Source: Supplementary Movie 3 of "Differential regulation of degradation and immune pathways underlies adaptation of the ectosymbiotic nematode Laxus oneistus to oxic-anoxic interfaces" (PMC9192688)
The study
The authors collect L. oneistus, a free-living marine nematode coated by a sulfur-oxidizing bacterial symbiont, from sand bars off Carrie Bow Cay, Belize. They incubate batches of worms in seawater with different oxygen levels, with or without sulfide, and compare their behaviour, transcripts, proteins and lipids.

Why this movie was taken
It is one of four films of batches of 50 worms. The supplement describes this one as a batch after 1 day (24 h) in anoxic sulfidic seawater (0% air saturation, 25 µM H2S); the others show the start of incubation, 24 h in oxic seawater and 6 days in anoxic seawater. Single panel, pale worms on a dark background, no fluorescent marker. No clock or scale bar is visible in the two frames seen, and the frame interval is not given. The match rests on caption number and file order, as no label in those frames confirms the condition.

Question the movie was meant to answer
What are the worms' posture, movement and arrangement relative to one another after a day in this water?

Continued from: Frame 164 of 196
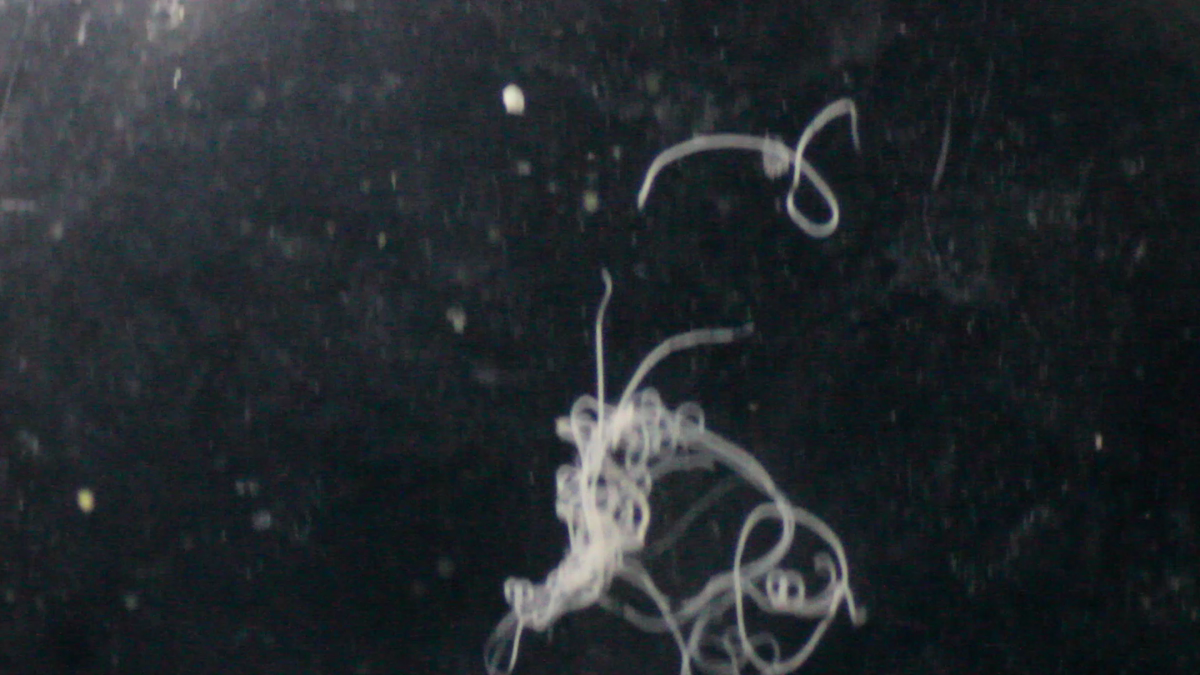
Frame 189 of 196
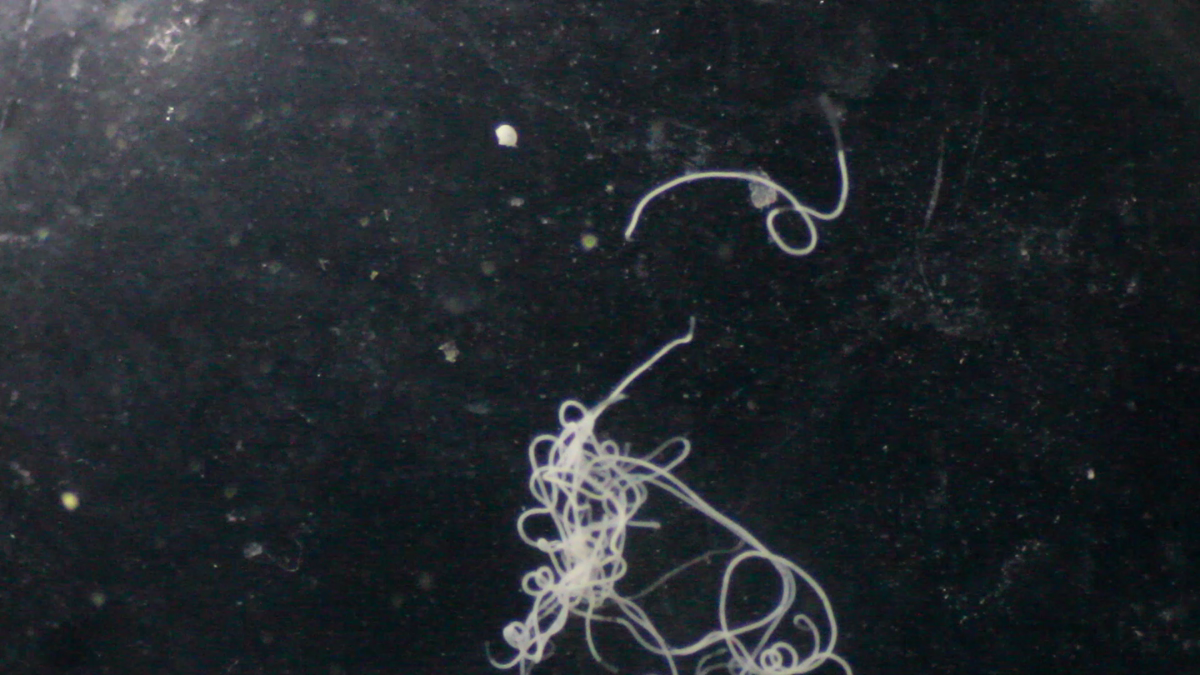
The longest-reaching worm abruptly gives up its outward probe. It first bows, then within a few frames withdraws into a loop at the top of the core, its tip apparently coming to lie across its neighbour's base. Bending on one side probably takes up the length, and the fade of its tip midway fits fast motion or tilting. The neighbour instead swings upward and straightens, leaving only a small hook at its translucent, probably anterior, tip.

The bundle's narrowing reverses: loops on its free side bulge out and open relative to the debris. The bodies bridging to the lower far loops lose their arch, through their own straightening or by being pulled taut between entangled neighbours. The knot still holds.

The solitary worm is plainly active, unhooking its front end and swinging it upward while tightening its loop. That end shows a sharp opaque-to-translucent boundary, as expected where the bare anterior meets the coat, while the opposite, opaque tail end stays put.

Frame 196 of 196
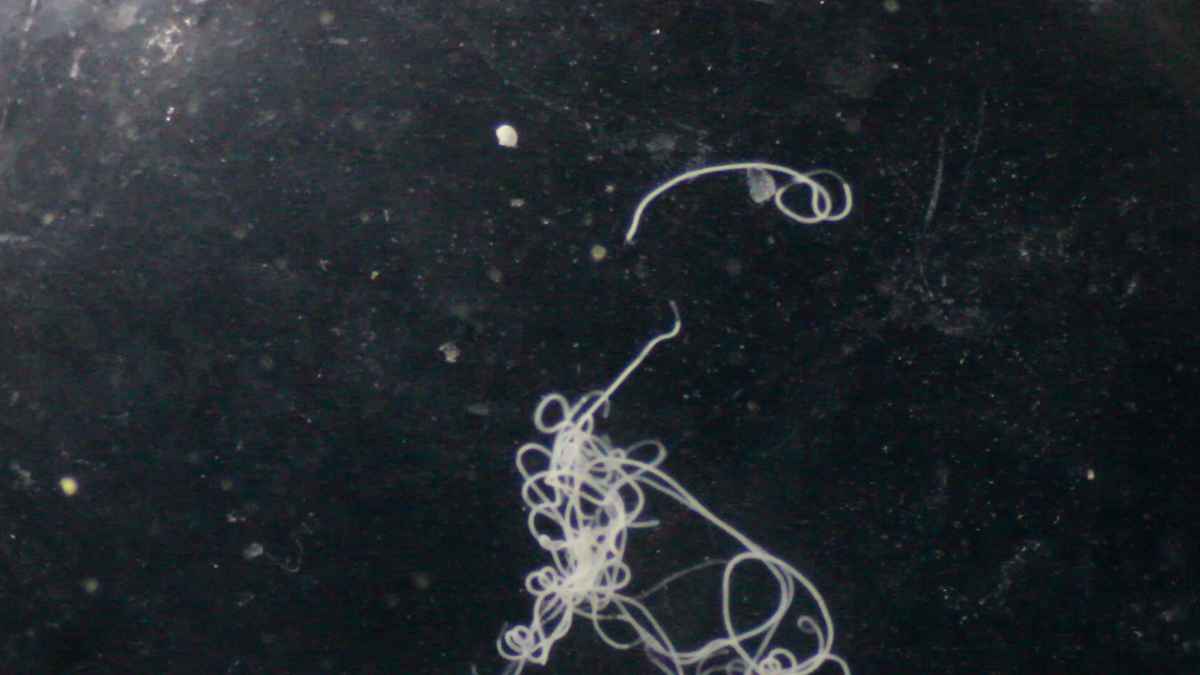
The solitary worm coils up by its own muscle action, without a neighbour to hold or pull it. Its raised translucent end, probably the head, sweeps over steadily and folds back across its body, while the first loop widens and shifts to overlap the new one. The opposite end stays almost fixed, so contraction along the inner side of the bend probably drives this locally.

In the knot, the withdrawn worm's apparent tip lifts off its neighbour's base and curls into a small hook, so that contact was loose. The outstretched neighbour swings slightly upward as its terminal hook broadens into a gentle S. A loop on the outer flank draws inward, while the bridging bodies barely change.

The film ends with worms flexible, still clustered and individually active. If this is the anoxic sulfidic batch, a day there has not abolished nerve and muscle function. Coiling alone needs no companions, but why the worms stay together remains unresolved.

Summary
Laxus oneistus moves by contracting longitudinal muscles against a pressurised body and carries a pale bacterial coat that is absent from its anterior (PMC3294214), seen here as translucent tips. The frame interval is unknown, so times are frame numbers.

At frame 1 most visible worms form a knot with free ends, and one lies apart. Through frame 105, worms bend, fold and probe at different moments while the knot holds. Contacts form and break: two tips looped together slide apart by 26, turns above the core separate by 110, and two worms appear to entwine by 118 and part by 125. One outstretched worm retracts from 133 and disappears among the loops by 156. Meanwhile, the upper far coil moves toward the core, compacting the upper group until about 164. By 189 loops reopen and the longest-reaching worm withdraws. The solitary worm feeds its front through its own loop while partly out of view (88–141), then coils alone by 196.

Local bending, crossing bodies and probably tugging between neighbours explain much of this. Touch-seeking is the known reason this species knots (PMC3294214), but no frame isolates it, and the role of mucus is unresolved. Shared shifts, and most blur around 70, 141 and 164, reflect camera or dish motion.

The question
The movie answers partly. Posture and arrangement are clear: most visible worms remain in one loose, changing knot, with coiled and looped bodies and extended free ends, while one stays apart (frames 1, 76, 144). Movement is also clear in kind: mostly gradual, local and individually timed bending, with occasional faster folding (frames 26–51) or withdrawal (172–178). The worms are neither uniformly limp nor dispersing.

The companion films show that clustering is not specific to this treatment: batches at the start and after 24 h in oxic water also knot, with active translucent front ends reaching out. Those knots are denser. Solidly overlapped body made up about 29–39% of the cluster's area here, against 59–69% at the start and 55–78% after a day in oxic water, a gap that survives stricter and looser thresholds. The six-day anoxic film is a closer view of loosely linked, still moving worms and cannot be compared the same way. Looser packing could be an effect of anoxic sulfidic water, but with one film per condition and different lighting and handling this is only suggestive.

Speed, the fraction moving and the cause of clustering cannot be determined, and all 50 worms cannot be counted. The frames themselves cannot confirm the treatment.

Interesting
First, contacts are readily reversible (1–26, 105–125). Worms may hold together by touch-seeking posture and friction more than strong glue. Confidence is moderate, because overlap in depth can mimic wrapping. Depth-resolved imaging, with mucus or lectin binding disrupted, would test this.

Second, the knot is looser than in the oxic and starting films. A worm short of energy, or seeking better water, might grip its neighbours less. Confidence is low. Replicate batches filmed at fixed magnification and known frame rate, with and without sulfide, would test it.

Third, front ends often bend while the body behind stays nearly straight (91, 110, 141). This could be sensory sampling under separate anterior motor control; the bending is fairly certain, the purpose a guess, and it also occurs in oxic water. Tracking tips in controlled oxygen or sulfide gradients, with matched uniform controls, would test it.

Fourth, a debris clump shifts with the solitary worm relative to other debris (compare 1, 76 and 196), while the longest-reaching worm leaves another clump behind (125–133). Mucus stickiness may differ between worms or body regions. Confidence is low, since pushing or clump weight could explain both. Bead-adhesion tests along coated and uncoated regions would help.

